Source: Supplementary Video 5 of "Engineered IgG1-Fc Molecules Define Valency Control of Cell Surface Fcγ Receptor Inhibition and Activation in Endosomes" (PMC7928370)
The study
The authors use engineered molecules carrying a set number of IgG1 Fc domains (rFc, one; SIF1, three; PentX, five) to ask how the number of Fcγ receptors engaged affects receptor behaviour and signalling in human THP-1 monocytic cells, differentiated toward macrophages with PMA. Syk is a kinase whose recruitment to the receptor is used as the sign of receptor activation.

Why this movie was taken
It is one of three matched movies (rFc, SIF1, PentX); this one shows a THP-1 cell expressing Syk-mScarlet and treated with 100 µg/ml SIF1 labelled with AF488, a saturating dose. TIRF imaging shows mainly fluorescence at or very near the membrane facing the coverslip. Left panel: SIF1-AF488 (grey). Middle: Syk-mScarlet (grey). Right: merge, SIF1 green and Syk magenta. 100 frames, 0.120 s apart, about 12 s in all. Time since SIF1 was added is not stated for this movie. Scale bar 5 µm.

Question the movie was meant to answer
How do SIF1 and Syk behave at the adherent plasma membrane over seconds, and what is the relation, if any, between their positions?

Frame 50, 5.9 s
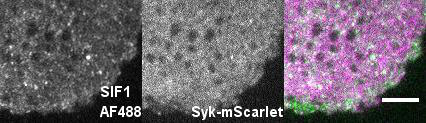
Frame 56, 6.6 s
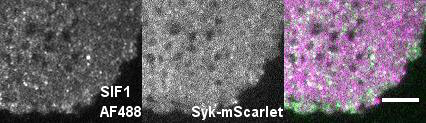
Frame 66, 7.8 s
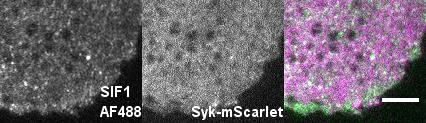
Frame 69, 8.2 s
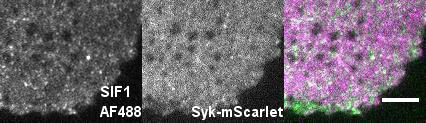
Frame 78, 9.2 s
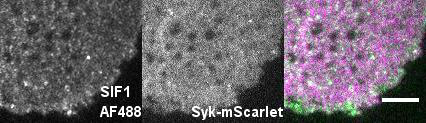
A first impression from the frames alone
Brief Syk puncta with little SIF1 keep appearing near the podosome-like gaps. Several held Syk puncta lie near the gaps (about 4.4–4.9, 6.4–7.1, 7.0–7.7, 8.5–10.0 and 10.9–11.6 s), with little SIF1 beneath them. From other work, Syk also acts downstream of integrins in myeloid cells, and macrophage podosomes are integrin-based. I infer that these puncta could be adhesion-linked Syk rather than Fcγ receptor signalling. The movie would then contain two Syk populations, one on ligand groups and one at adhesions. Other puncta form near the margin, so preference for the gaps is not yet shown.

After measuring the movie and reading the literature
Brief Syk spots are not gap-linked
In the one cell filmed, short-lived spots of the signalling kinase Syk flicker at the underside with no clear match to the SIF1 ligand, as the paper already says, but only 21 of 42 lie within about 0.7 µm of a dark gap where chance predicts about 26, so nothing here ties them to adhesions.

The first reader saw brief Syk spots beside dark round gaps in a macrophage-like cell, with little SIF1 beneath, and proposed Syk at integrin adhesions rather than at Fcγ receptors. The deciding tests (adhesion labels, integrin or receptor block) cannot be run on this movie. The reader's other test, distance to gaps, can, and it came out against the idea.

The spots are real: 45 tracks, none in the inverted movie and one or two when frames are shuffled. Tracks long enough to count span about 0.6 s. Four of the five named windows match. Similar spots occur with rFc and PentX.

SIF1 beneath them is not clearly raised. Only 1 of 42 tracks exceeds the random 95% limit. One of the channel shifts gives p=0.041, but p=0.135 once the choice of shift is allowed for, and two tracks do sit on SIF1. The same kind of measure is strongly positive in Video 3, where Syk gathers on IgG. A weak overlap remains possible.

Gap nearness fails. Within 5 px of any gap lie 21 of 42 tracks against 25.7 expected; for large gaps, 10 against 12.1. Twelve threshold combinations agree. Large gaps show a lean in median distance (p=0.11 to 0.21), not significant. When half the injected spots were placed beside gaps, the test found it in 8 of 8 runs, and in 0 of 8 when none were. It could miss a share below about a third. The other two movies show no preference.

So a majority link to gaps is refuted in this cell; a small one is not. Adhesions away from gaps are untested, and the gaps are unlabelled, so calling them podosomes is inference.

The likeliest account is one or a few Syk molecules visiting the membrane. Two facts do not fit simple random visits: short-interval repeats exceed chance even without the busiest site (9 v 2.31, p=0.002), perhaps split tracks or blinking, and the left third of the cell has fewer spots.

The paper already reports fleeting Syk bursts of about a second or less that rarely overlap the ligands, and plots their frequency (Fig. 3C). It makes no gap comparison. Syk binding to integrin tails is known, as is Syk on FcγR clusters; my searches found no report of Syk spots at podosomes. What remains is an ordinary negative.

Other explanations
1. Integrin or podosome-linked Syk as a main population, about 0.04. For: Syk binds integrin β tails (PMC7819857); non-significant lean towards large gaps (p=0.11-0.21). Against: 10 of 42 within 5 px of large gaps v 12.1 expected, and a 50% share would have been caught in 8 of 8 runs. A minority share under about a third is not excluded. Integrins away from gaps are not tested by this at all.
2. Syk on SIF1-bound FcγR as the main cause, about 0.05. For: uncorrected p=0.041 at one shift; two strong single overlaps. Against: 1 of 42 tracks above the 95% limit; corrected p=0.135. Dense, saturating label limits the test.
3. Recurrent docking sites or a held, blinking molecule, about 0.08. For: site (110,20) flashes in five tracks; repeat excess above. Against: beyond 10 frames and without that site, 3 v 1.94 pairs, p=0.30; close repeats may be one track split in two.
4. Noise, compression or bleed-through, about 0.03. Against: inverted and shuffled controls; low SIF1 at spots. The steady (88,57) spot is in both channels and was excluded.

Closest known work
PMC7928370 (source, opened in passages): nearest. Same spots, duration and poor ligand overlap; no test against gaps. What is left as new is only a negative: no gap preference in one cell.
PMC4789268 (opened in passages): Syk joins antibody/FcγR clusters in frustrated phagocytosis; there Syk follows surface-bound ligand.
PMC7819857 (opened; only the abstract matched my words): Syk binds integrin β tails directly; a screen, no matching passage on podosomes or TIRF.
PMC11933580 (opened for Syk): VAV1 at macrophage podosomes, Syk or Src kinases cited as activators; no Syk imaging in the passage returned.
PMC3577682 (not opened, search result only): Syk-Vav1 in integrin αMβ2 signalling.

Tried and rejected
Gap nearness: twelve threshold combinations, large gaps, merged sites and rings, stratified by x, frames 37 on, counts within 5 px: none significant. Margin preference: 37.5 v 40.3 px, p=0.32. Spots are fewer in the left third (2.03 v 5.32 and 6.03 per 1000 px), where haze is brightest; detection there is only slightly lower (0.83 v 0.91 and 0.88), so this is unexplained. First injection was too faint (3-25% found) and was repeated. Recurrence: significant at short separations, not at long ones without one site. More tracks here than with rFc or PentX (45 v 5 and 10) not pursued: one cell each, different display scaling, and Fig. 3C shows no difference across cells. Automatic scale-bar read of 27 px conflicts with about 37 px by eye and was not used.

